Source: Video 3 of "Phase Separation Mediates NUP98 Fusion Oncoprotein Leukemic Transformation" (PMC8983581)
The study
The authors express NUP98–HOXA9 (NHA9), a leukaemia-associated chimeric protein, in cultured cells and film the nuclear puncta it is known to form. NHA9 joins a disordered region of NUP98, rich in phenylalanine-glycine (FG) motifs, to the DNA-binding homeodomain of HOXA9. They alter each part to test what it contributes to the puncta.

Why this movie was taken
It is part of testing whether DNA binding affects puncta. A live HEK293T cell expresses G-NHA9–ΔDNA, that is, NHA9 tagged with monomeric EGFP and carrying three homeodomain mutations meant to weaken DNA binding. Green is the tagged protein; no DNA or membrane marker is shown, so the edges of the nucleus and cell are not labelled. Single panel; spinning-disk confocal, each frame a maximum projection of 10 planes 0.3 µm apart, so objects at different depths can overlap. One frame every 10 s, 19 frames, clock in mm:ss from 00:00 to 03:00. The length of the white scale bar is not stated.

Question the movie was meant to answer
How do the green bodies formed by the DNA-binding mutant behave over a few minutes, in position, shape, size, number and contacts with each other?

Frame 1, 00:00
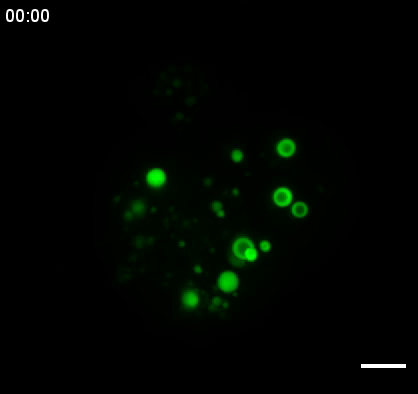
NHA9 works through two parts: the FG-rich NUP98 segment is disordered and makes many weak, cohesive contacts, while the HOXA9 homeodomain grips DNA. In leukaemia-type NHA9, self-association is thought to concentrate the protein at chromatin sites as many small nuclear puncta, where it can recruit transcriptional regulators. Here the homeodomain is weakened but the FG region is kept, so the cell tests what the assemblies do when their chromatin tether is loosened.

At the start, G-NHA9–ΔDNA has already condensed, so strong DNA binding is not needed to form bodies. Little signal lies between them, so most of the visible protein is in the condensed state. Bodies range from faint specks to large, round spheres, and that roundness suggests surface tension, as in liquid-like droplets, though shape alone cannot prove fluidity. Several large bodies are bright shells around a dimmer core, so the protein is depleted inside; perhaps they enclose another phase or other material. Some bodies lie side by side or overlap, which in this projection need not mean contact. Without a DNA marker, I cannot say which are nuclear. A separate cluster of faint puncta probably belongs to a neighbouring, lower-expressing cell. Whether bodies move, fuse or stay apart is still open.

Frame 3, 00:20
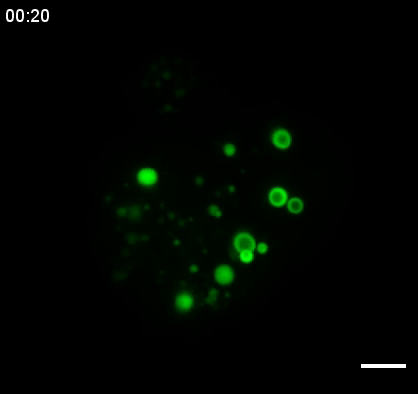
The large G-NHA9–ΔDNA bodies are mobile: over 20 s they shift relative to one another, beyond the drift they share. Neighbours change spacing, and the small bright body that lay over the side of a large shell slides outward around it, though the two outlines still overlap. Weakened DNA binding may free them to move, but a cytoplasmic location or a stirring cell would also explain this. The faint puncta in the neighbouring cell instead shift together, nearly keeping their pattern, as if carried by one nucleus or cell.

Meeting has not yet meant merging. The two adjacent shells draw only slightly closer, their edges nearly touching, yet both keep separate rims and dim cores. FG cohesion should favour coalescence, so perhaps they lie at different depths, or a surface layer or viscosity resists fusion. A fainter small pair overlaps more but remains two-lobed. The slight flattening of one bright body may be motion during the z-stack rather than deformation.

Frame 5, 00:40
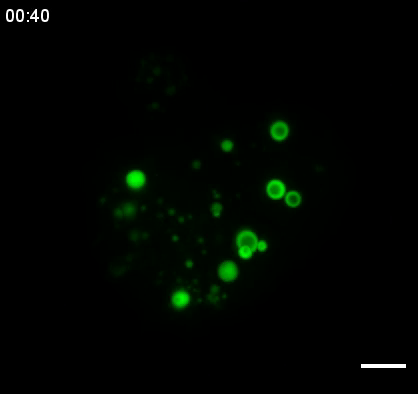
The G-NHA9–ΔDNA bodies keep crowding together without coalescing. Around the large lower shell, the small bright body slides back over the rim and the other small neighbour closes in until their outlines meet, yet all three remain distinct. The adjacent shell pair moves together at almost constant spacing, so they may be attached or carried by the same surroundings. In the fainter pair, the smaller partner briefly lies over the larger, then protrudes from a different side: the overlap was not a completed fusion, and the two probably passed at different depths or rolled around each other.

Motion still differs between bodies: the bright solid body travels outward, away from the others, while the shells move another way, so one whole-cell shift cannot explain it. The bright body that looked flattened is round again, which fits either motion during the z-stack or surface tension restoring a sphere. Shells and dim cores persist, indicating that this internal arrangement is stable over tens of seconds.

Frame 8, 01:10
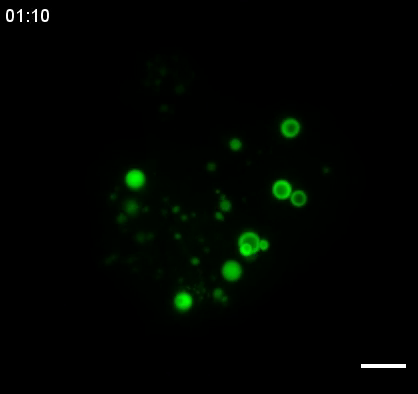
The cell now separates two G-NHA9–ΔDNA bodies that looked joined. In the fainter central pair, the smaller partner comes away within 10 s and stays clear of the larger one, so their overlap was either a difference in depth or a weak, reversible contact. Tiny specks also approach the larger partner, but no absorption is visible.

Elsewhere contacts last: the shell pair travels at almost fixed spacing, and one small body stays at the large shell's rim. The small bright body slides further over that shell, yet both keep their outlines, which fits passage above or below; engulfment is possible, but the projection cannot show it.

Motion is partly collective. Bodies nearer the neighbouring cell shift furthest, as do that cell's puncta, while lower ones move little, so the cell is probably turning or deforming. I would therefore attribute less of the earlier motion to weakened DNA tethering. The bright outer body hardly moves, and one faint body outruns its neighbours, so some independent motion remains.

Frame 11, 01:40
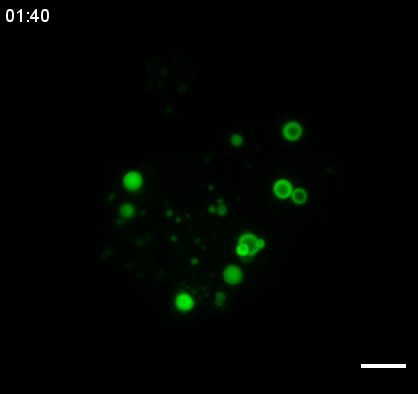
G-NHA9–ΔDNA bodies keep making and changing contacts without a completed fusion. In the central pair, the smaller partner touches the larger again within 10 s, swings around its edge and is slightly apart by 01:40, so their association is weak and reversible, or they pass at different depths. A small faint pair near the lowest bright body also swivels. At the large shell, the right-hand neighbour moves onto the rim while the small bright body slides to the opposite side, its own dim core visible; all outlines persist. If these are true contacts, something slows coalescence, perhaps a viscous or gelled surface.

Bodies also appear to change depth: one faint body nearly disappears while another on the far side sharpens and brightens, more likely entering or leaving the imaged slab than dissolving or growing. The upper shell and a nearby small body move in opposite directions, so cell turning alone is insufficient; local stirring or diffusion probably contributes.

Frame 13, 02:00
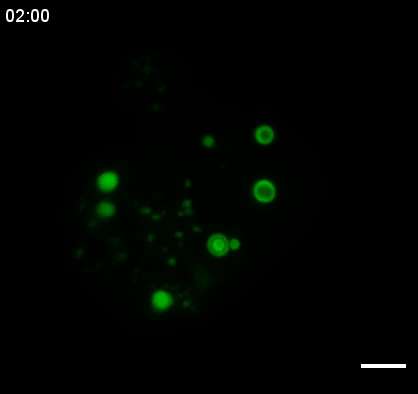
The first convincing fusion now happens: two G-NHA9–ΔDNA shells coalesce. At 01:50 the long-adjacent pair overlaps, with a bright partition still between their dim cores; 10 s later one round shell with one core remains. Its diameter is larger than either parent's and roughly what their combined volumes predict, so one simply hiding behind the other is unlikely. Rim and core both merging, then rounding within about 10 s, points to liquid-like material with surface tension. This weakens my earlier suggestion of a gelled surface; a slow step, such as draining the film between bodies, may have delayed merging.

At the lower large shell, contacts rearrange instead. The right-hand neighbour, overlapping the rim at 01:40, now stands off with a narrow gap, so that contact was reversible or only a projection. The small bright body is nearly concentric inside the shell's outline, which fits engulfment, but also overlap in depth.

The solid body below fades to a blur by 01:50 and nearly vanishes by 02:00, probably leaving the imaged slab. Several other large bodies dim slightly and the visible set of specks changes, so the cell has probably shifted in depth too. Both cells also shift sideways together, mostly after 01:50, so this displacement is largely shared cell or stage movement.

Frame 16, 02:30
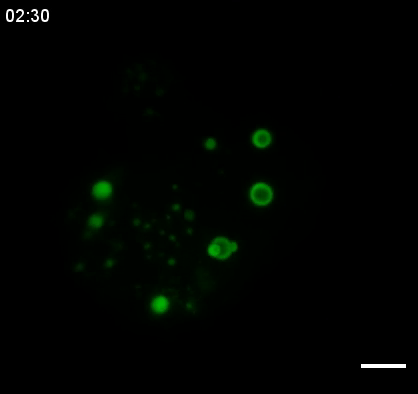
The small bright G-NHA9–ΔDNA body was not engulfed by the lower large shell: it slides off-centre by 02:10 and bulges past the rim by 02:20, its outline still visible. My earlier engulfment reading now looks unlikely; it probably passed above or below, or is rolling over the shell's surface. On the opposite side, the other small neighbour closes its gap and by 02:30 joins the rim without a clear dark boundary. That could be early coalescence, but it still protrudes, so fusion is incomplete or merely apparent in projection.

The fused shell keeps one rim and one core and is round at 02:30 after a slightly oval outline at 02:20, supporting true merger and a stable, fluid shell. Among the faint central bodies, a lobed cluster becomes one rounder, mottled body, perhaps by fusion, perhaps by tighter packing.

The two solid bodies on the far side spread apart and move further than the shells, mostly by 02:10, so the cell's interior is not shifting as one rigid unit.

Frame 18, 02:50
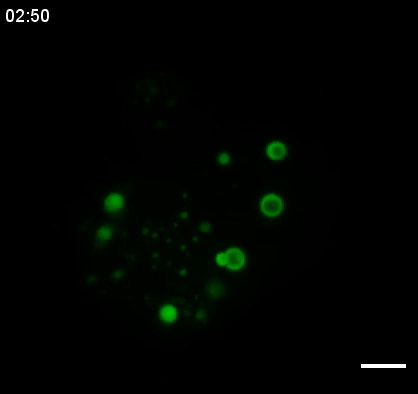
The lower G-NHA9–ΔDNA shell may now be taking in its small right-hand neighbour, but overlap in depth fits as well. The joined bump still protrudes at 02:40 and is gone by 02:50, leaving a round outline, as surface tension would do to a merging droplet. Yet the rim on that side stays thickened inward, as if the small body, or its material, lies over or inside the shell's edge. The same neighbour overlapped this rim about as deeply at 01:40 and then stood clear at 02:00, so joined outlines alone do not prove fusion here. The added volume is too small to prove it by diameter.

The small bright body on the opposite side does not merge. It moves outward and now protrudes well past the rim, further weakening engulfment, so contact alone does not guarantee fusion.

The blurred body below the shell brightens again, supporting its earlier fading as movement out of the imaged slab rather than dissolution. Both cells shift together, so most displacement is shared; the central mottled body outpaces its speckled neighbours yet stays one body.

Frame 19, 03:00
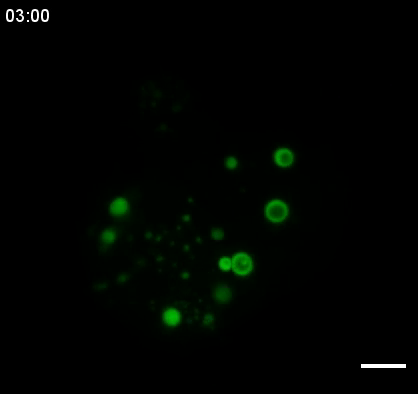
The small bright G-NHA9–ΔDNA body and the lower shell now sit edge to edge with a thin dim line between them, mainly because the shell moves further than its partner. After minutes of overlap both remain round and separate, so the small body was not engulfed, and most of the overlap was probably a difference in depth.

A compact bright spot now appears within that shell's core, further inward than the thickened rim left where the right-hand neighbour disappeared. That inward progression fits the neighbour sliding above or below the shell, though protein enclosed during a fusion, or another speck, would look the same. I would therefore treat that fusion as only possible, unlike the first, whose product still has one round rim and one core.

The mottled central body outruns its speckled neighbours on top of a drift shared by both cells. Over three minutes, then, the mutant forms mobile, rounded, often hollow bodies that meet often but fuse rarely. That fits viscous, liquid-like droplets, though without a DNA marker or an intact-homeodomain control here, this movie cannot assign their mobility to weakened DNA binding.

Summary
NHA9 joins a cohesive FG-rich segment to a DNA-binding homeodomain. With the homeodomain weakened, the protein is already condensed at 00:00 into specks, bright solid-looking spheres and shells around dim cores, with little signal between them. FG cohesion probably holds the bodies together: in other work, deleting the FG repeats abolished NHA9 puncta (PMC11423334). This movie does not test it.

The bodies move with shared cell drift and also relative to one another. Through 01:40 they approach, overlap and separate without a completed fusion. The adjacent shell pair stays close for nearly two minutes, overlaps at 01:50, and by 02:00 is one round shell with one core. Its size roughly matches the parents' combined volume, as expected of a liquid with surface tension. Beside the lower shell, a small neighbour overlaps the rim at 01:40, stands off at 02:00, overlaps again by 02:30 and disappears as a separate body by 02:50. A rim thickened inward, then a spot over the core at 03:00, mean it may have passed above or below rather than fused. The small bright body on the opposite side overlaps this shell for minutes, yet ends beside it, separate. Some brightness changes probably reflect movement in depth.

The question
The movie answers partly. The bodies are mobile, as changing spacings show from 00:00 to 00:40. They are mostly round, with the large ones roughly keeping their size except at fusion. Contacts are frequent, often reversible or only apparent. One fusion is convincing (01:50–02:00; compare the pair at 01:40 with the single shell at 02:30) and another only possible (02:30–02:50), so the number of large bodies falls by one through fusion. Specks cannot be counted reliably as they change depth.

Whether weakened DNA binding causes this behaviour is not answered: there is no intact-homeodomain control or DNA marker here, and fluidity was not measured directly. In the paper's companion movie of intact NHA9, each nucleus holds more than a hundred small puncta and no large shells. That fits a role for DNA binding, but expression levels were not matched in the films.

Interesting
1. *Dim cores.* The fused shell keeps a single core, so another phase or excluded material may fill it. The dim cores are clear, their content unknown. Caps inside the projected slab could hide a core, so solid-looking spheres may also be hollow. Full-depth stacks, RNA, protein and membrane stains, and electron microscopy would test this.

2. *Long contact before rapid fusion.* The shell pair rounds within about 10 s after nearly two minutes side by side. In a faster companion movie of the same mutant, a small touching pair stays two-lobed for about 6 s, then rounds within roughly 3 s. Film drainage or a surface layer may delay merging; a depth gap is the alternative. I am moderately confident of the delay, not its cause. Faster 3D imaging, photobleaching recovery of rim and core, and controlled droplet contacts would help.

3. *A field of fine specks among larger bodies.* By 02:30–03:00 the central specks largely keep their pattern, like the neighbour's puncta, while large bodies lie mostly around them. The faint haze is also two to three times brighter among the specks than around the upper shells, though blur from bright bodies may add to it. Perhaps the specks are nuclear, still held by chromatin, and the large bodies cytoplasmic. This is a guess; DNA and nuclear-envelope markers, with tracking of both populations, would test it.

